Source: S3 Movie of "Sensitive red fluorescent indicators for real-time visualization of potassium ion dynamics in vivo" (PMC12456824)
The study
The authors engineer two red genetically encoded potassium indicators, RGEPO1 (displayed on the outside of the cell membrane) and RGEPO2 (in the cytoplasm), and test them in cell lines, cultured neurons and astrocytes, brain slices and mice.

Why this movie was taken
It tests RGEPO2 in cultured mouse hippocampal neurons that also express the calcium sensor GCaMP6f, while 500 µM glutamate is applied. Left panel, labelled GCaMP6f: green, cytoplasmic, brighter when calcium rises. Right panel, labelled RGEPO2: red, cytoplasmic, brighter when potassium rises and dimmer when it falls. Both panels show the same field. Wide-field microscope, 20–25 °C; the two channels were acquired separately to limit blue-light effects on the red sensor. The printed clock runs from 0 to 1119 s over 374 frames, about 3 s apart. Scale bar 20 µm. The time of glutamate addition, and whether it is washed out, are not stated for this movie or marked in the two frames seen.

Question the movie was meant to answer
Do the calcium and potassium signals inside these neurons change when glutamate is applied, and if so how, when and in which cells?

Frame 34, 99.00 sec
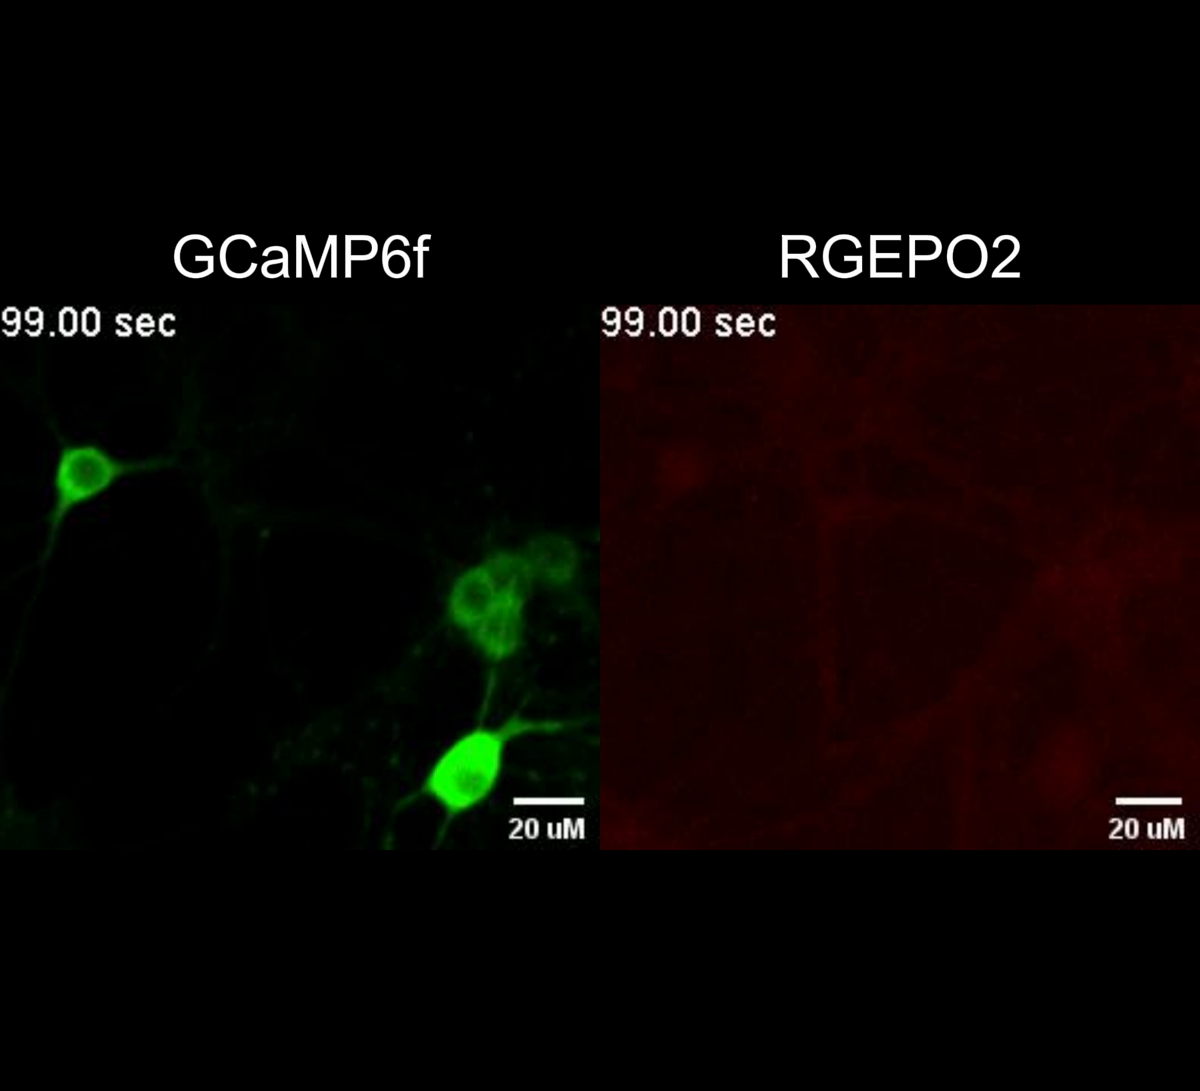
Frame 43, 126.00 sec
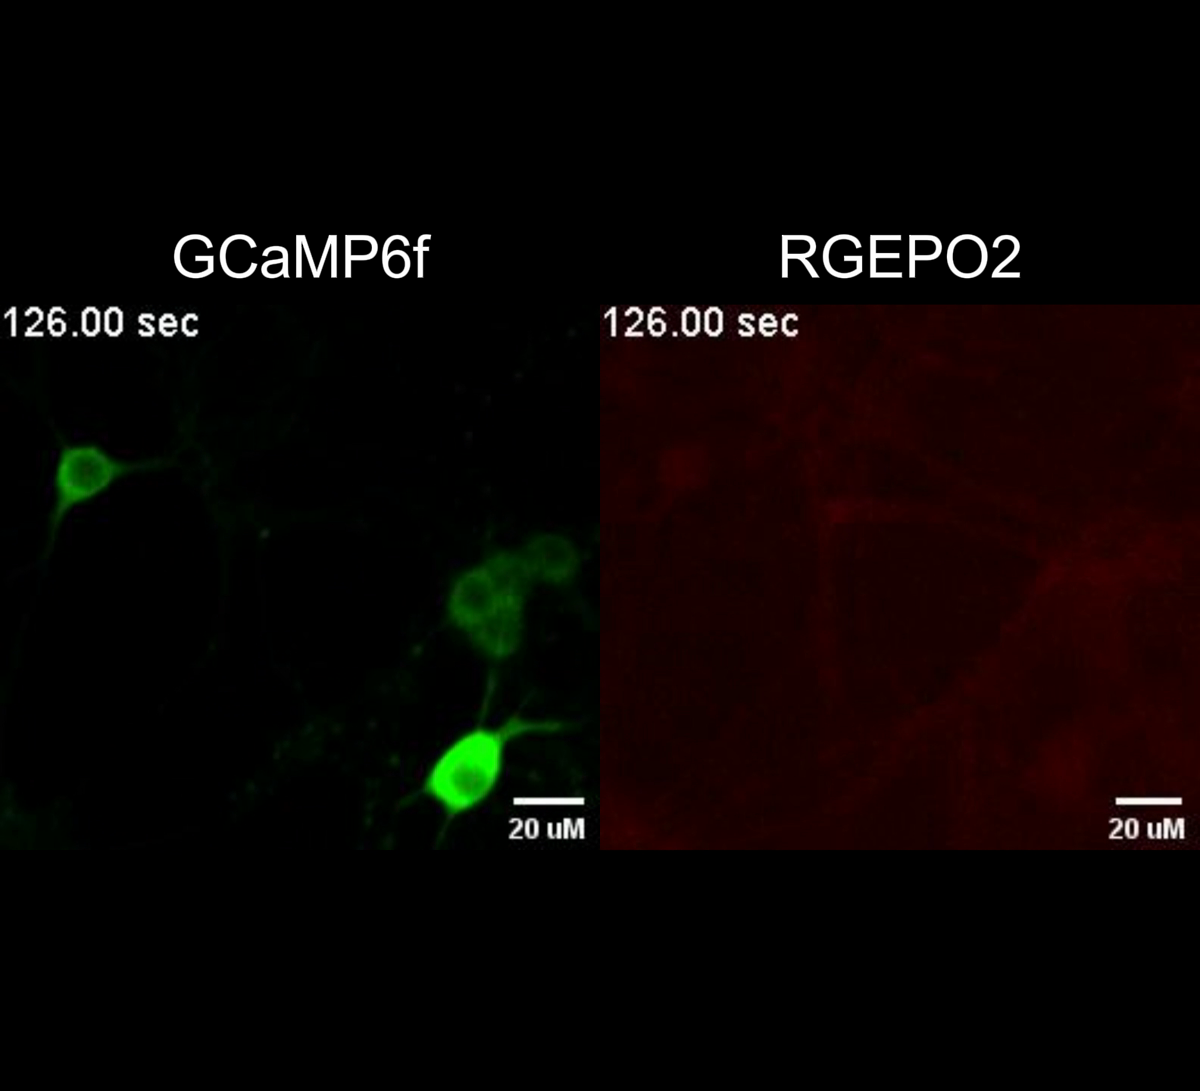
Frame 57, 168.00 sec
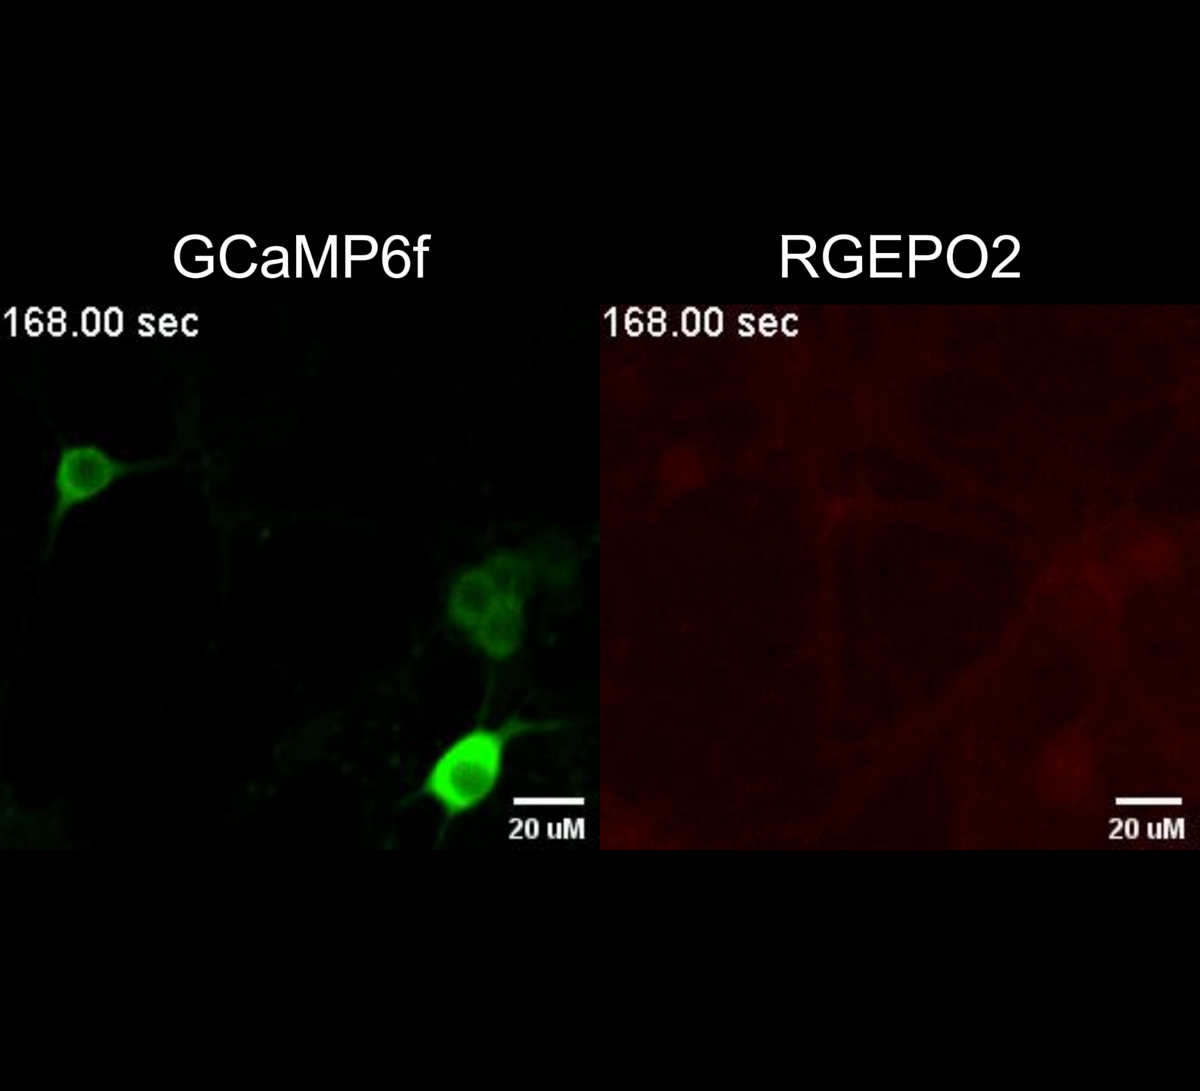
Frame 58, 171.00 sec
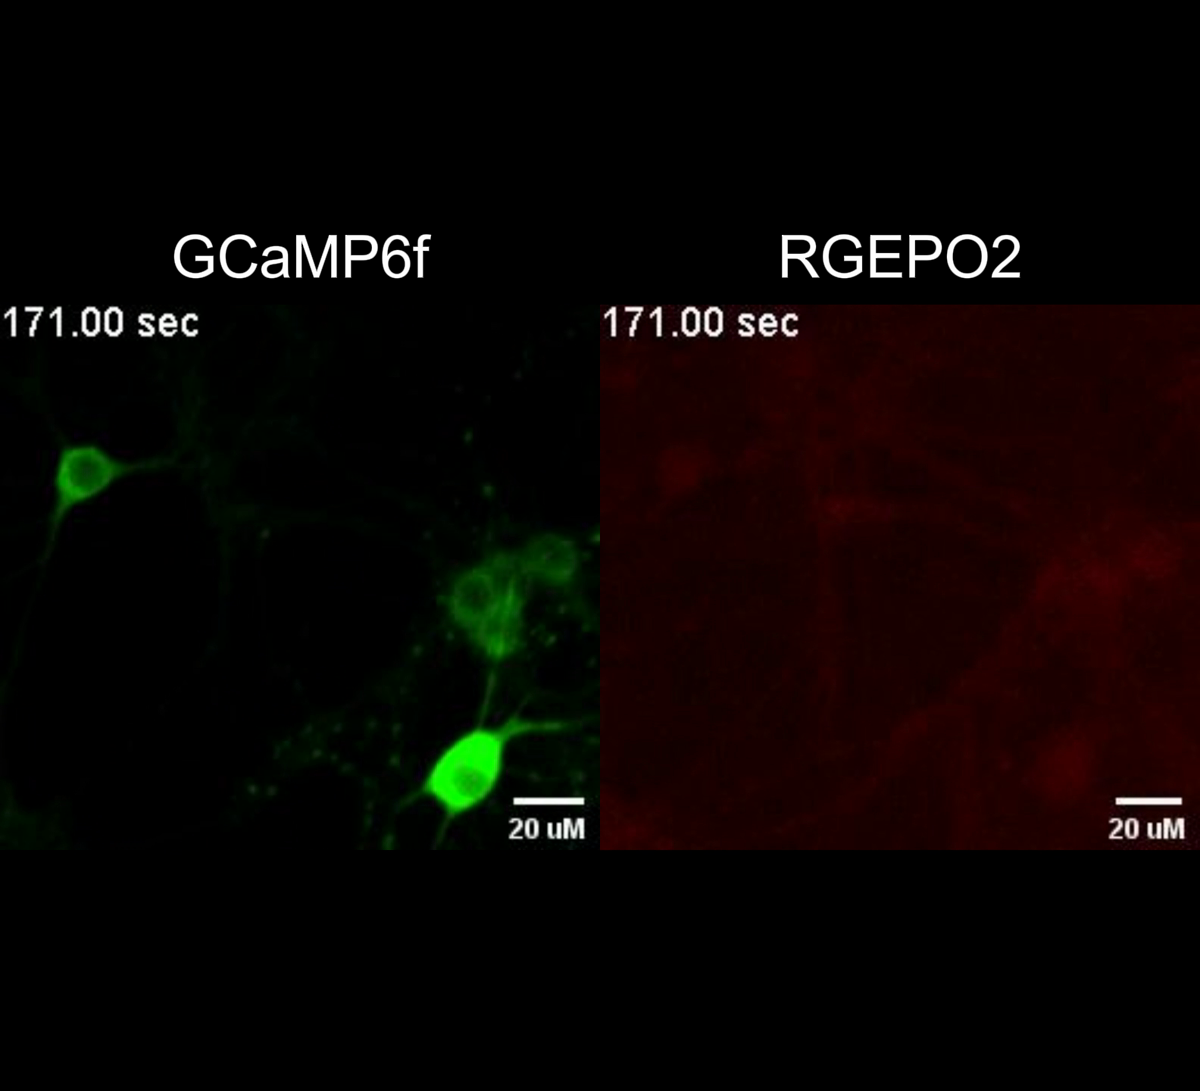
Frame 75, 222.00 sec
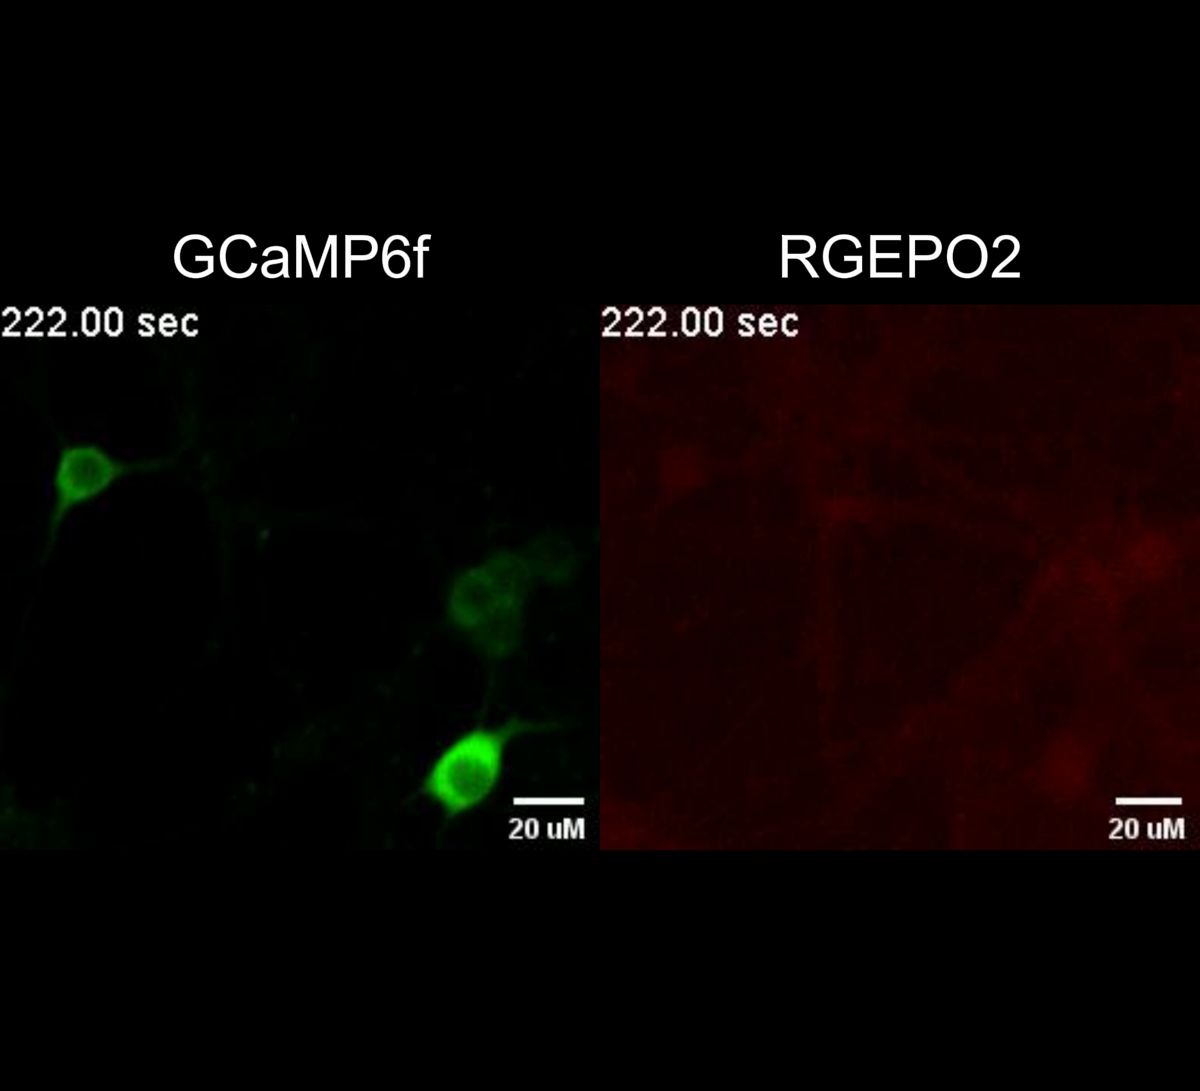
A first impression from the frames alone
A local second calcium wave about two minutes after the ACSF mark, followed by an RGEPO2 dip. Seen: within one or two frames at 168-171 s GCaMP6f more than doubles in the paler soma, rises by about half in the lowest clustered soma and lights neurite dots, then fades over 20-30 s. RGEPO2 in the paler soma dips from about 45% to 34% by 186 s and then passes its earlier level. The isolated neuron changes by only about 5%. The opposite, ordered changes make focus shift unlikely. Inference: a local depolarization, self-released glutamate, reversed glutamate uptake or a spreading-depolarization-like event in partly recovered tissue. No second stimulus is marked.

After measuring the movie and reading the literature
Neurons fire up again together after glutamate washout
In one field, about two minutes after the washout mark, calcium surged once more for roughly 20 seconds in all six cell bodies measured, and the slowly recovering red potassium signal turned down again clearly in five of the six; a renewed network discharge would explain this, but cause was not tested and a small acid shift could also make the red dip.

The cause is untested: no blocker, pH sensor, flow record or second glutamate movie exists, and the paired calcium-potassium event was found in 0 of 1 other movies opened.

What is seen is one event in one field. Glutamate loads the neurons with calcium and RGEPO2 falls steeply, reaching a trough near 111-120 s before starting to recover. At 168-171 s calcium rises again in six of six somata, from 2.8-fold in the paler cell to 1.1-fold in the isolated one, with a half-width near 20 s. The image does not move, blur or repeat.

The red dip reaches further than the first reader said. With local background, five of six somata fall below all 265 later windows; the upper-right soma does not (40 of 265). The isolated neuron dips by 13-14%, with a nearly flat surround, so it was not spared. A wave is not shown: the fraction of the rise reached at 168 s has no clear gradient.

The best reading is a prolonged synaptic discharge as excitability returns. The culture later fires eleven field-wide calcium bursts, and the event's pattern resembles them (0.67) more than first glutamate contact (0.39). S4 has a delayed calcium step after KCl. Several measurements go the other way. The event is far longer than the late bursts. Those bursts and S4 show no clear red dip. The lower dendrite and the puncta have large calcium rises without a red dip, though they are dim in red. A stray glutamate pulse should have excited the isolated neuron, which rose 9.5-fold at first contact but 1.11-fold here; it is not excluded.

Whether the dip is potassium is also open. RGEPO2's K+-bound pKa is 7.82, and by my calculation 0.06-0.14 pH unit of acidification would suffice. That calcium load acidifies neurons is established knowledge, not measured here.

The paper reports one calcium peak and one potassium trough, and Fig 5D averages 98 neurons into smooth curves. S1 Data was not available. The nearest paper, PMC11178854, shows potassium loss with bicuculline hyperactivity, in separate cultures from calcium; PMC8167095 shows synchronous calcium transients after a washed-out insult. What remains new is both signals in the same cells, once, after brief glutamate: a modest new case. TTX or receptor blockers at washout, a pH sensor and repeat dishes would decide it.

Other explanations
1. Acidification makes the red dip, alone or in part (about 50%; compatible with a discharge). For: pKa 7.82, small shift enough; a pH dip was seen with bicuculline activity by others. Against: nothing here; untested.
2. A returning glutamate or perfusion pulse (about 25%). For: single event, slow decay, no flow record. Against: pattern differs; isolated soma 9.5x at frame 9 but 1.11x here. Already loaded or desensitised cells could change the pattern.
3. Spreading-depolarization-like event or reversed uptake (about 8%). For: dip in 5 of 6 somata. Against: no front seen at 3 s sampling, small against the first response.
4. Focus, drift, lamp, or compression (about 2%). Against: shifts at most 0.15 px, local rings nearly flat, opposite signs in the two channels.
5. Green bleed-through or blue photoactivation (under 1%): both would brighten red.
6. Calcium deregulation of dying cells (about 3%). Against: synchronous and falls again in 20-30 s.

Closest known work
Nearest: PMC11178854 (opened at passages). lc-LysM GEPII 1.0 falls 12.7% in cortical cultures driven by bicuculline, lagging calcium, with a pH dip. Same: network hyperactivity lowers a neuronal K+ signal. Differs: drug-driven; K+ and Ca2+ in separate cultures; no glutamate washout.
PMC8167095 (opened at passages): synchronous, TTX-sensitive calcium transients after a washed-out Mg2+-free insult; no K+ imaging.
PMC10341462 (opened at passages): clustered paroxysmal depolarizations with calcium oscillations; bicuculline; no K+ imaging.
What is left as new: both signals in the same cells, as one spontaneous relapse during recovery from brief glutamate, in one field. No search hit reports this; searches cover titles and abstracts only. The GEPII-NMDA paper cited by the source was not opened.

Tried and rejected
Travelling wave: no gradient. Drift, focus, repeated frames: none. Haze from neighbours: local rings change little. Lamp: rejected by rings and neurites. Red dip at 11 late bursts: none clear. Coupled event in S4: calcium step only. Returning glutamate: disfavoured by pattern, not excluded. Upper-right soma's red dip: not above its own noise (40 of 265). A last literature search on neuronal acidification was refused, no searches left.

